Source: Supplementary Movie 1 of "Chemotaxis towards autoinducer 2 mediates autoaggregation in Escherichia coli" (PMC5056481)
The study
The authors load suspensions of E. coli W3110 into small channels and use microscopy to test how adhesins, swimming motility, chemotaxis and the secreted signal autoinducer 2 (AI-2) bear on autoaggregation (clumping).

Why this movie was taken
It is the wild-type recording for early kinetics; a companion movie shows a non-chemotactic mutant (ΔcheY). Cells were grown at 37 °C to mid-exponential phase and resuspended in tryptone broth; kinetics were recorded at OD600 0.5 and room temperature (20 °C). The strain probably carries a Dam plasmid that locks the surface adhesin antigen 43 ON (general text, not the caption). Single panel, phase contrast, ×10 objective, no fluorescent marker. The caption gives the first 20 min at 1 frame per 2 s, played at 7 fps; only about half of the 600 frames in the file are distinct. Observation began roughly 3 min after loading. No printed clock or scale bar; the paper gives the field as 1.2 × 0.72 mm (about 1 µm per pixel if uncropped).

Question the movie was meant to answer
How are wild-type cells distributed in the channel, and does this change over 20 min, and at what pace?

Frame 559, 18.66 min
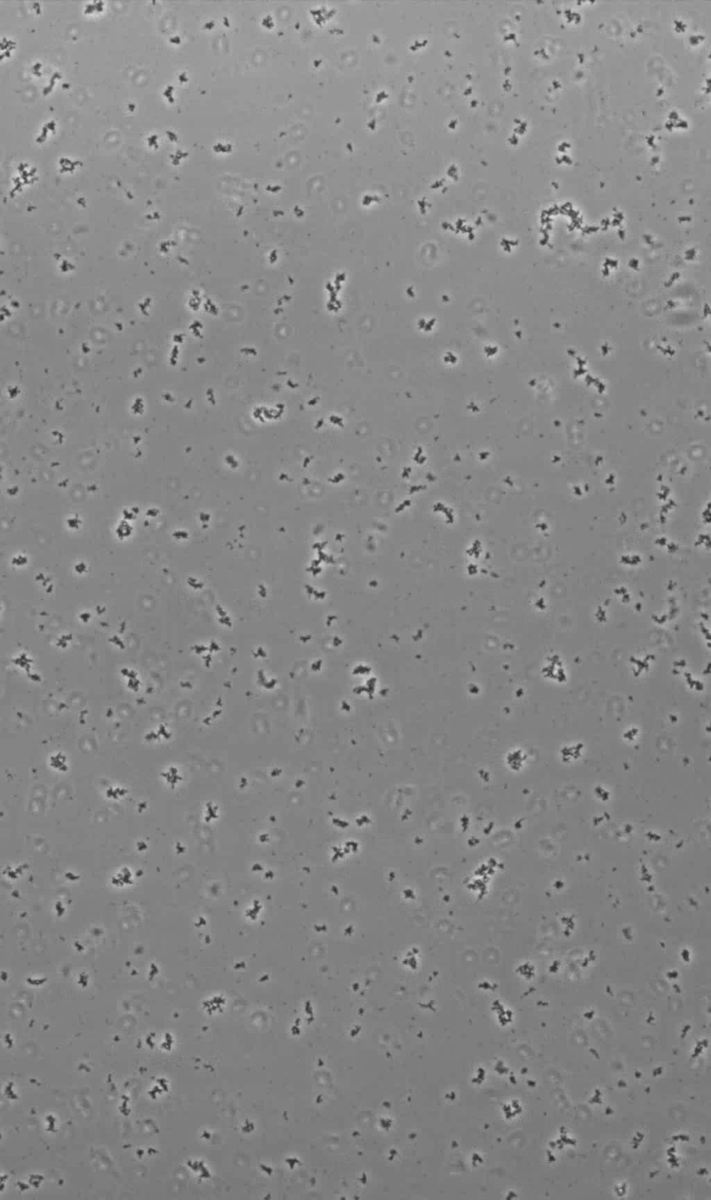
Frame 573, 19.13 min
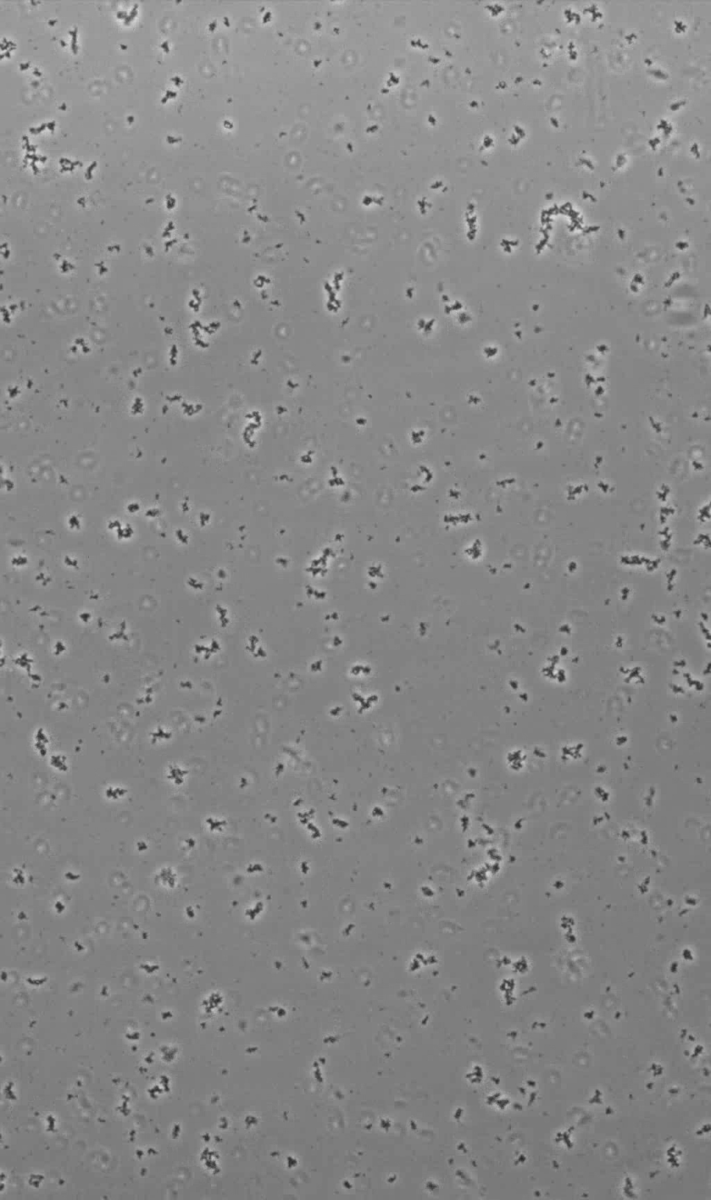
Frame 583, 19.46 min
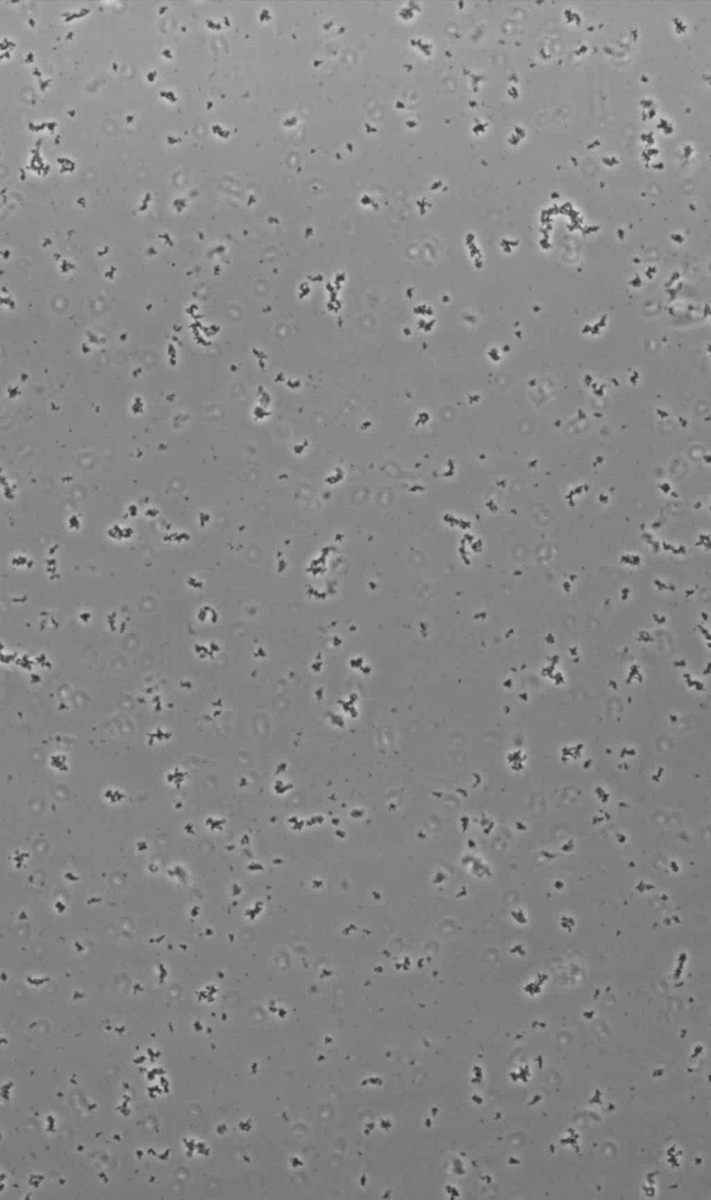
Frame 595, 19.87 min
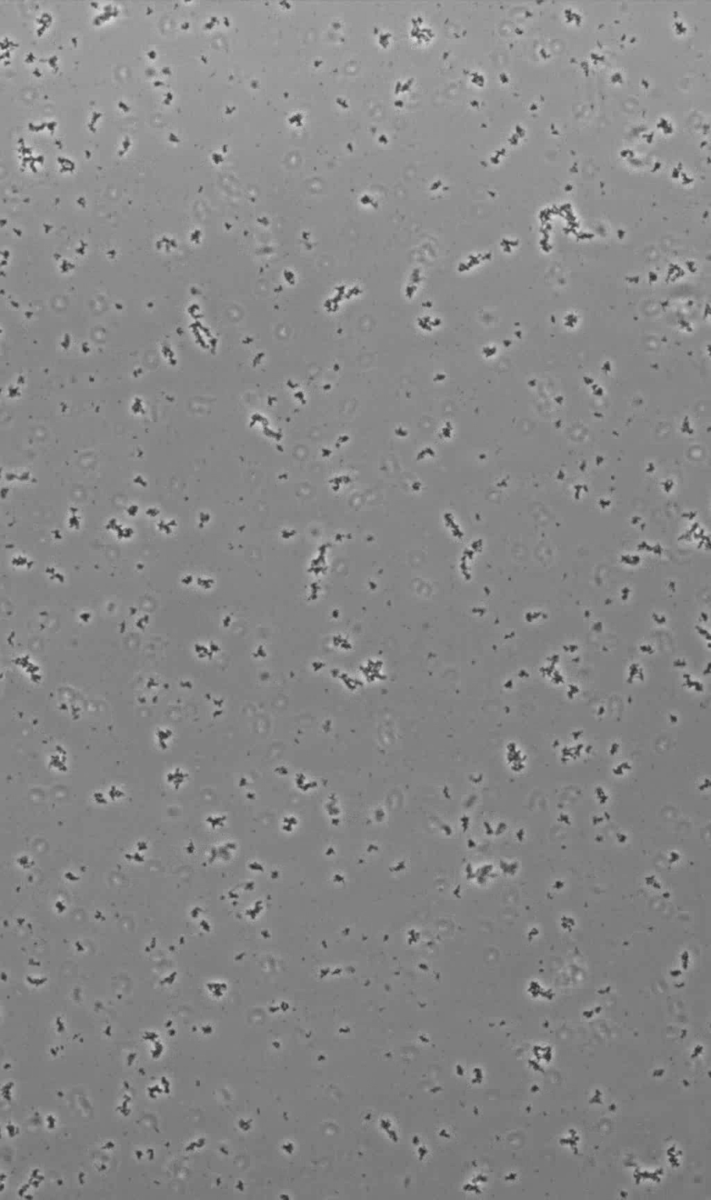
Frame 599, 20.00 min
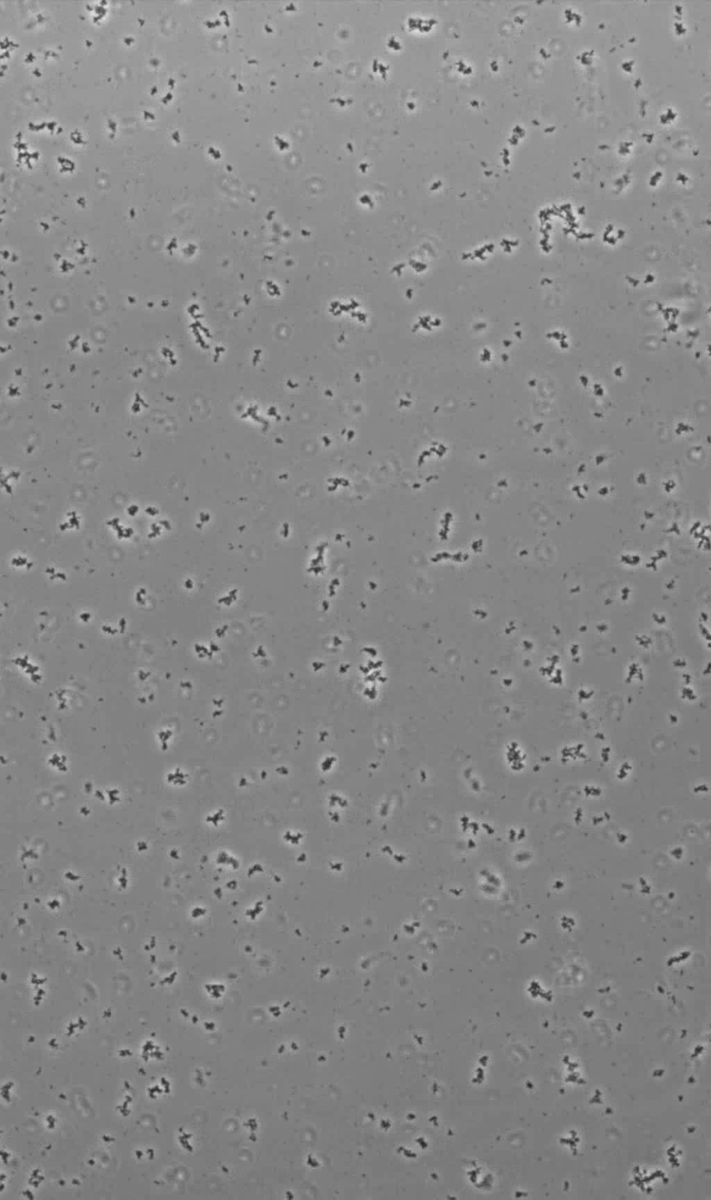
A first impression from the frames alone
A cluster spins persistently almost in place, like a multicellular rotor. The notes report more than one and a half turns without reversal, at about 25–30° per second, while a small neighbour hardly moves; the sampled frames show it upright, level and oblique at nearly one site. Bound swimmers pushing off-axis could give a steady torque, but tumbling should interrupt each cell's thrust, so a persistent direction suggests averaging over several cells, a tethered pivot, or wall-induced chirality. Important caveat: only about half the file frames are distinct, and a rod looks alike after 180°, so sparse sampling could hide the true direction or rate.

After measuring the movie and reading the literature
Swimming bacterial clumps spin mostly one way
A clump of stuck-together E. coli turned around one fixed point on the surface, came free and spun clockwise about three turns in a minute, and 67 of 75 other sites with a steadily turning clump in the same movie also turned clockwise; what drives it was not tested.

E. coli cells that stick together through antigen 43 can keep swimming, so a clump is a body that may carry many motors. The tests that would name the cause of its spinning are absent here: there is no paralysed mutant movie, no view of flagella, no floor-ceiling comparison, and the number of optical image flips is unknown.

What is seen is clear for one clump. It is about 25 px long with unlike ends, so its direction can be read. It settled over a dark spot already on the surface, lay still for about 20 s, then swung clockwise round a fixed point, with a fit residual of 0.4-0.7 px and one pause. Near frame 585 it left that point, looped, and turned at 27-28°/s. In the last minute it made about 3.1 turns, or 2.8 if the two final frames are left out; for one of these the matcher's first choice was backward and was replaced by its runner-up. In short late windows a fixed point fits fairly well again, so a second pivot is possible. Its nearest neighbour was still to 0.16 px, but a clump to the left moved off, and flow was not measured. Frames are not duplicated.

A survey adds a group result. Most tracks do not turn persistently (97 of 731 do). Of 75 distinct sites that do, 67 turn clockwise. In ΔcheY, whose motors do not switch, 14 of 17 do. The 80 and 210 min movies lean clockwise in step counts only, with too few persistent tracks to test. Mirrored images reverse the count.

A shared sense argues against random off-axis thrust as the sole cause, and a pivot gives no torque. I favour flagellar torque and thrust of bound cells near a wall (0.55), the effect that makes single cells circle. Free swimmers striking the clump (0.25) predict the same sense and are not separated. The speed-up on release coincides with a change of outline, so it does not decide.

The parts of the source paper I opened show amount, number and size of aggregates, not rotation. Nearest opened papers: E. coli microcolonies circling at an air surface with no preferred sense (PMC5822344), and passive discs turned clockwise on glass by E. coli (PMC13086583). Left as new is the shared sense in adhesin-bound clumps, also without CheY. Labelled ΔmotA clumps in a motile bath would decide: if bound cells supply the torque, those should not spin.

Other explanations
(1) Circling free swimmers strike the clump and turn it, as reported for inert discs and colloid aggregates (PMC13086583). It predicts a shared clockwise sense on glass too, and I have no measurement that separates it from the preferred cause; the still neighbour may simply be glued down. 0.25. (2) Achiral off-axis thrust in a random cell arrangement (raft model, PMC5822344): explains one clump's steady turning and looping and the minority sense, but alone predicts equal numbers, against 67 of 75. For the target alone it cannot be excluded. 0.1. (3) Pivot only: fits frames 570-584; one pivot for the whole run fails, a second late pivot is not excluded. A pivot supplies no torque, so it is an addition, not a full rival. (4) Local flow or vortex: the nearest clump is still to 0.16 px, both senses coexist and all quadrants agree, but no tracer flow was measured and the left clump moved. 0.05. (5) Aliasing: marked end and steps mostly of 0-72° from a resting start make it unlikely for the target, below 0.03; in the survey it blunts large steps (172:149 at 160-175° in wild type).

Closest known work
Nearest opened: PMC5822344 (passages). Same: E. coli microcolonies of swimming cells move in circles. Differs: air-liquid interface and no preferred sense. PMC13086583 (passages). Same: clockwise turning on glass from swimming E. coli, faster with more trapped cells; its introduction reports inert colloid aggregates turning clockwise on glass and anticlockwise at air-water (its ref. 20, Grober 2023, not found in search 38). Differs: passive bodies. Left as new: a shared sense (67 of 75 sites) in adhesin-bound clumps of the swimmers themselves in a closed channel, also seen without CheY (14 of 17). From memory, not opened and not returned by searches 26, 27, 32, 39: Schwarz-Linek 2012 (polymer-induced E. coli clusters rotating as rotors) and Chen 2015 (Serratia clusters turning counter-clockwise at an air interface); these could reduce the novelty further. PMC7834020 (abstract only): single H. pylori near surfaces.

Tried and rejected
Duplicate frames: rejected. One fixed pivot for the whole run: rejected, with the late-window caveat above. Handedness bias of the software: rejected by the mirror test. Tumbling as a need for the bias: the ΔcheY bias speaks against it on only 17 sites; rates were not compared because ΔcheY clumps are fewer and smaller. Not measured: tracer flow, hits by free swimmers, cell number in the clump. Survey runs above 1000° in small clumps were set aside because steps near 180° alias; rotor counts use only tracks of at least 5 steps, all at or below 90°, at least 90% of one sense and at least 90° net. One segmentation threshold served all movies although ΔcheY has weaker contrast, so its clumps are under-sampled. The first script failed on an import.

